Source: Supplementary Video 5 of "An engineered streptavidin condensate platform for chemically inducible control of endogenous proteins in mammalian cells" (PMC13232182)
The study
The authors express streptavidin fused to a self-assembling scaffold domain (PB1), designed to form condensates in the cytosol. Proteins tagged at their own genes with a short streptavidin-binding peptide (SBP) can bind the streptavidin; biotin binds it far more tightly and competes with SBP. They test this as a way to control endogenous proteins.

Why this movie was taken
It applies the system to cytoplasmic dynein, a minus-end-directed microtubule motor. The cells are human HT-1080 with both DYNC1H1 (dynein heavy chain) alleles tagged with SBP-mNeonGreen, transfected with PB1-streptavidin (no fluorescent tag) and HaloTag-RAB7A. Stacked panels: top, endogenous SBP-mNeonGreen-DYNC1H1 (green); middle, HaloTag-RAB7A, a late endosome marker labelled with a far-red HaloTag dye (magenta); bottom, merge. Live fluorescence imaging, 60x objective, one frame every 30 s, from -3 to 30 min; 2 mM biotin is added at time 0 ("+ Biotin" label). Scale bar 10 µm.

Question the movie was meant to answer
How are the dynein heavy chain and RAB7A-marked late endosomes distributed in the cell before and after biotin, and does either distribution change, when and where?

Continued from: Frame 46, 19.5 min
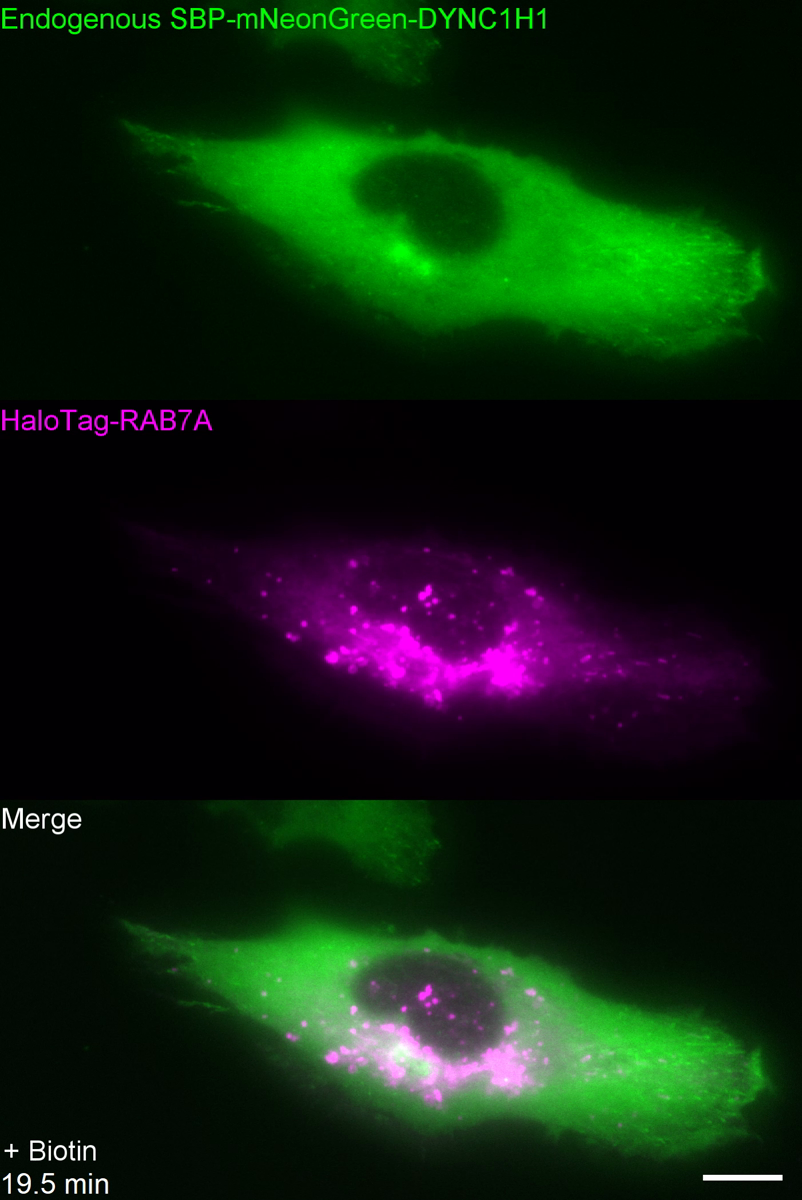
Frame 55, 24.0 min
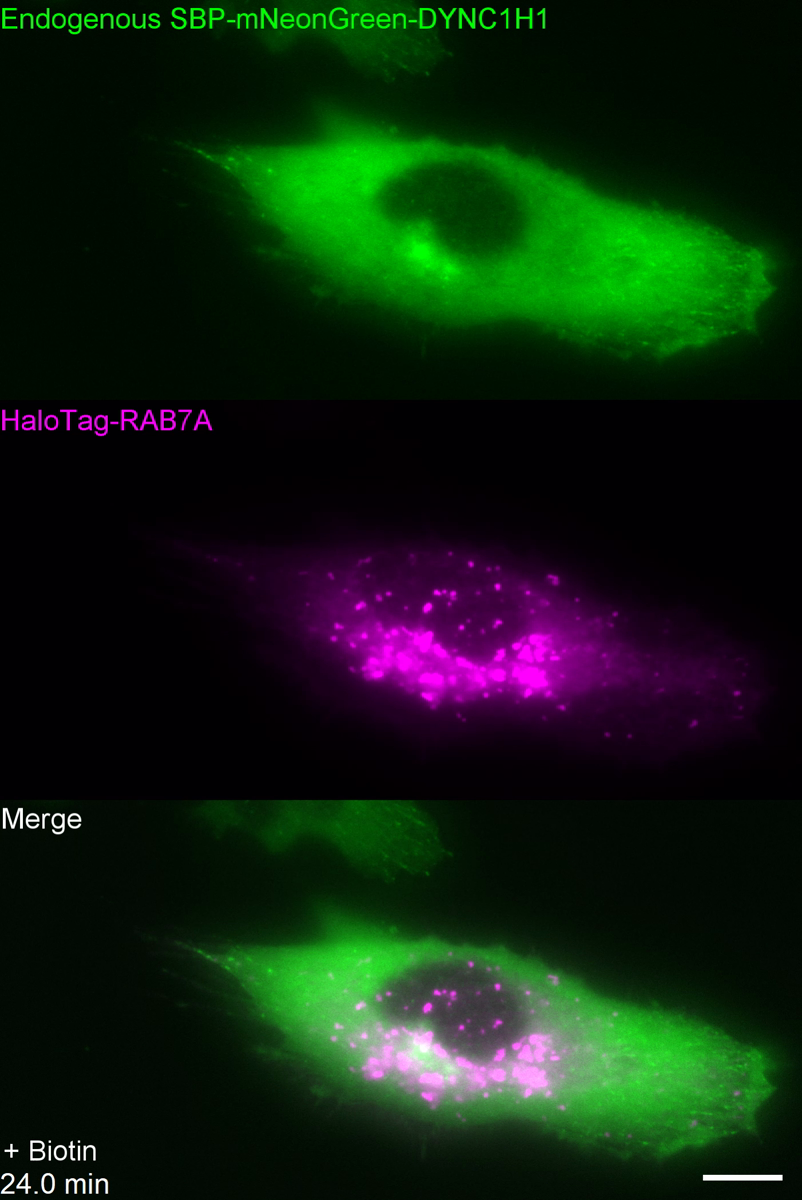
Late endosomes remain gathered beside the nucleus, but the pool is dynamic rather than locked together. The distal-facing RAB7A clump and the small group above or below the nucleus loosen into separate vesicles by 24 min, so the consolidation I described at 19.5 min was transient and stable tethering there is less likely. A slight focus change may sharpen individual vesicles. Few RAB7A vesicles remain along the trailing side, while some still sit near the distal margin, as expected if kinesin keeps operating against dynein.

The cell is now clearly migrating toward its distal end. Its rear tip retracts by 8 to 9 µm, more than half of that in the last minute or so, leaving faint processes that are probably retraction fibres, while the nucleus advances roughly 3 µm and the ruffling front gains much less. Such an abrupt withdrawal fits adhesions letting go at the rear, though adhesions are not labelled. The endosome band and juxtanuclear dynein focus travel with the nucleus. That focus persists with little further loss, so centrosomal dynein and residual condensate both remain possible. Elsewhere dynein stays dispersed, with puncta at both ends, indicating that its release is sustained.

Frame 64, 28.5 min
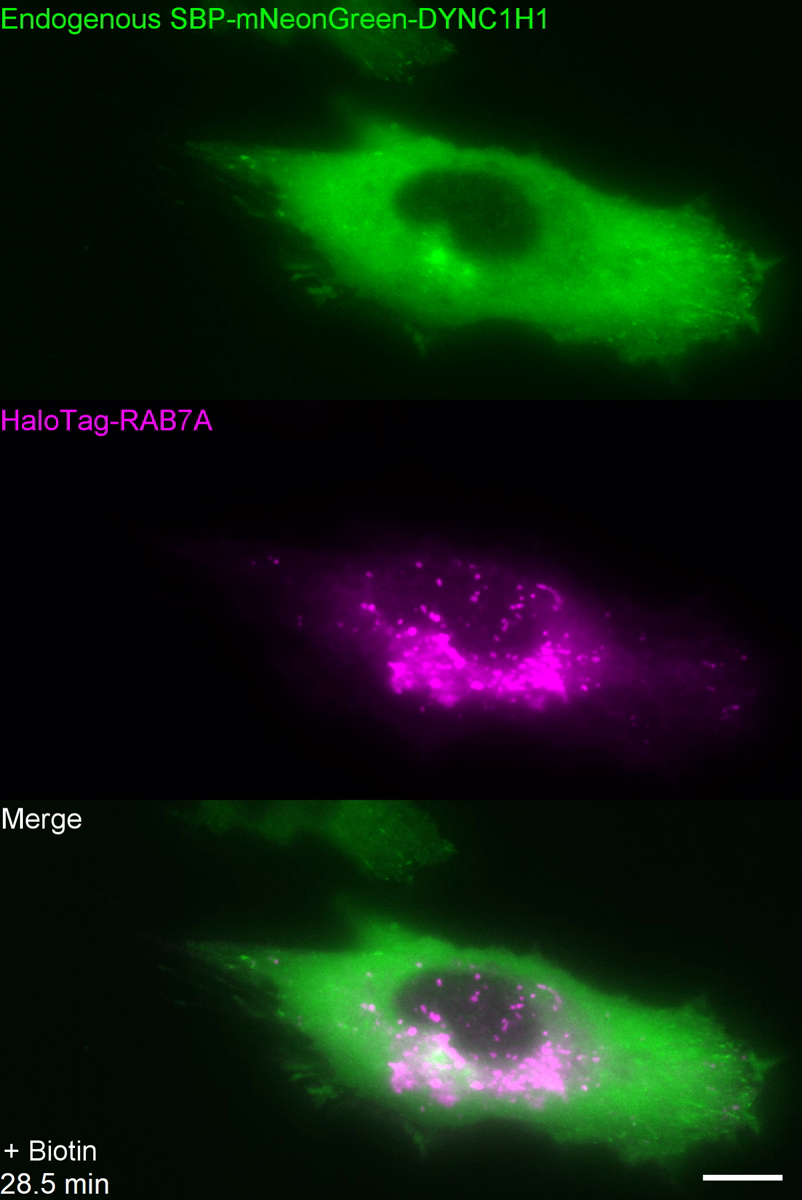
Late endosomes stay gathered beside the nucleus, with dynein apparently holding most of them against kinesin. The RAB7A band shortens by about 2 µm, mainly from its trailing side where loose vesicles become fewer, but it grows no brighter, so it is at most slightly more compact. Its trailing edge moves forward 4 to 5 µm, more than the roughly 2 µm advance of the nucleus, so carriage with the nucleus cannot fully explain the change; dynein transport, or cytoplasm squeezed forward by the retracting rear, could contribute. Small vesicles still occupy the distal margin and a few lie toward the rear. Some near the nucleus elongate, one into a curved profile that may be a tubule or motion during exposure.

The juxtanuclear dynein focus is smaller again, one main spot with dim neighbours, so slow release from residual condensate may continue; centrosomal dynein remains possible. The rear keeps withdrawing, leaving dynein-containing streaks that are probably retraction fibres, but the distal front does not advance. Migration now looks like rear retraction rather than whole-cell advance.

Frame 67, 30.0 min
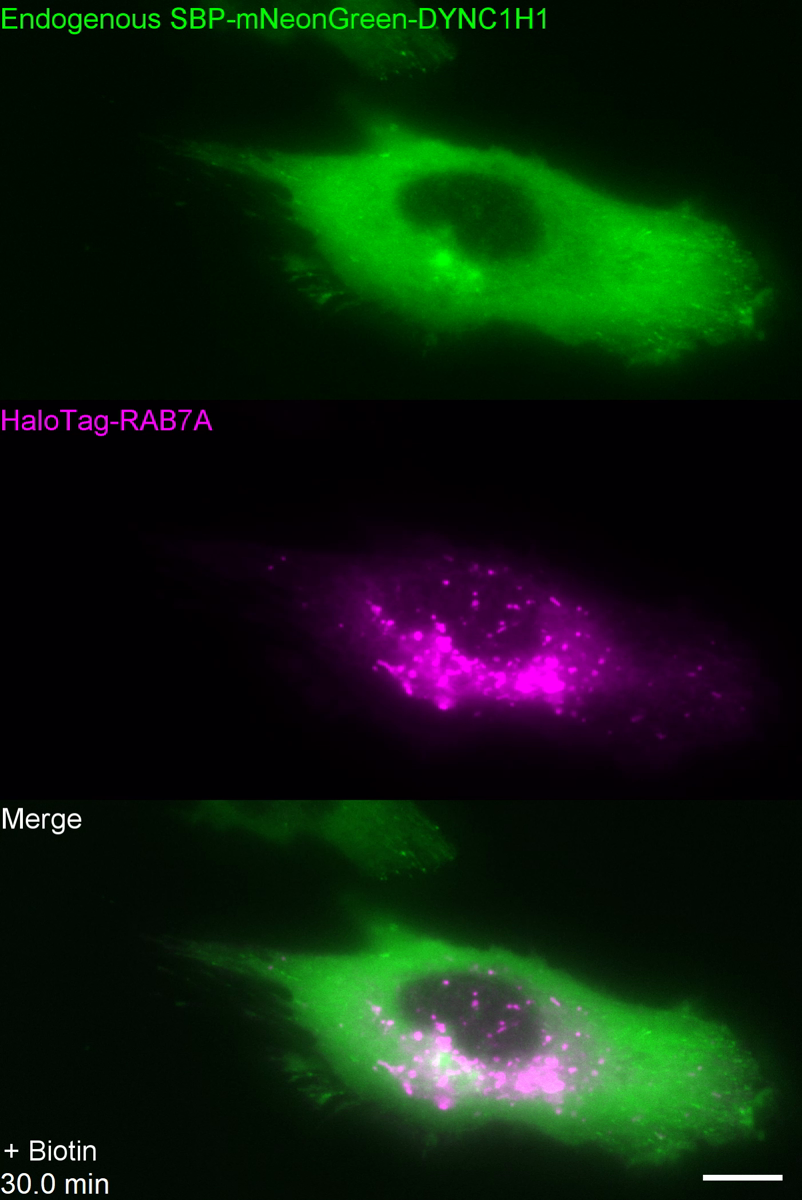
Late endosomes end the movie in a dynamic perinuclear steady state, with released dynein apparently offsetting most outward kinesin transport. The RAB7A band keeps nearly the same length and area beside the nucleus while its vesicles keep changing position, and by 30 min a thin, bent RAB7A profile projects rearward from its trailing edge. This may be a tubule pulled along a microtubule, a row of vesicles or motion during exposure. The curved profile near the nucleus is gone within 30 s, so it was transient. Small vesicles still shift position near the distal margin, showing that clearance is incomplete.

Dynein stays dispersed, with puncta and streaks at both ends and no sign of recapture. The small juxtanuclear focus persists as one main spot with a neighbour. In the authors' companion movie with inducible condensates, a similar dynein focus is present before any condensate forms, which favours centrosomal dynein, although residual condensate is not excluded here. The rear narrows slightly further while the front does not advance. Overall, dynein began leaving the condensate within a minute and crossed the cell over the next few minutes, and distal endosomes left as it arrived, consistent with restored inward transport.

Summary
Late endosome position reflects dynein pulling inward against kinesins pulling outward. Before biotin, most visible dynein is held in one condensate that looks 13 to 15 µm across, the cytosol is depleted, and many RAB7A endosomes crowd the distal end, as expected if kinesin dominates. A second group already lies near the condensate. Biotin, known to outcompete SBP, is followed within 0.5 to 1 min by dynein spilling into nearby cytosol. Dynein begins to brighten the distal end at 1.5 to 2 min, and the gradient nearly flattens by 6 min except near the tip. The distal endosomes start to thin at 1.5 to 2 min, are half cleared by about 3 min and are sparse by 6 min, while the juxtanuclear pool grows. Consolidation slows after 10 min, and from about 15 min the endosomes form a fluctuating band beside the nucleus, with small vesicles still near the periphery. Dynein stays dispersed to 30 min, with puncta at both cell ends and a small juxtanuclear focus. This sequence fits restored minus-end transport.

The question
Both distributions change. Dynein goes from one condensate (-3.0 min) to a crescent (1.0 min), a gradient across the cell (2.5 min) and nearly even cytosol with a shrinking juxtanuclear body (6 to 10.5 min). RAB7A endosomes go from distal and juxtanuclear groups (-3.0 min) to mainly one perinuclear band (10.5 min), still present at 24 and 30 min. For this cell, the movie answers the descriptive question clearly. It answers the cause only partly: it shows one cell with no vehicle or untagged control, individual runs cannot be followed at 30 s intervals, saturation hides early loss, and the scaffold is unlabelled. A companion movie with labelled scaffold and kinesin-1 shows the scaffold staying intact as its motor leaves, so dynein release without scaffold dispersal is likely here.

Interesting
First, endosomes lag biotin but hardly lag the dynein around them. At half clearance local dynein has made only about a third of its eventual rise, so a partial pool may tip the balance. In the companion RAB5A movie dynein is released minutes later, and the peripheral early endosomes also clear later, about half by 9 min as dynein reaches them. This ties the response to dynein rather than to biotin itself, though it is two cells and cell thickness affects the signal. Stragglers may lack adaptors, which is a guess. Fast imaging of dynein, dynactin and RILP on endosomes, with RILP knockdown, would test this.

Second, a dynein focus persists beside the nucleus, in an indentation visible from 1.0 min. It could be centrosomal dynein or residual condensate, and either might deform the nucleus. A similar focus exists before condensates form in the companion movie with inducible scaffold, which favours the centrosome. Its persistence is certain, its identity unresolved. Labelled streptavidin, a centrosome marker and nocodazole would separate these.

Third, the distal margin ruffles after release, and the rear retracts 8 to 9 µm, mostly between 21 and 24.5 min, while the nucleus moves distally. Dynein might restore polarity, but the long delay before rear retraction makes coincidental migration equally plausible, and the faint margin before biotin makes comparison difficult. I have low confidence in a link; longer baselines with a membrane marker, and biotin on cells without streptavidin, would test it.

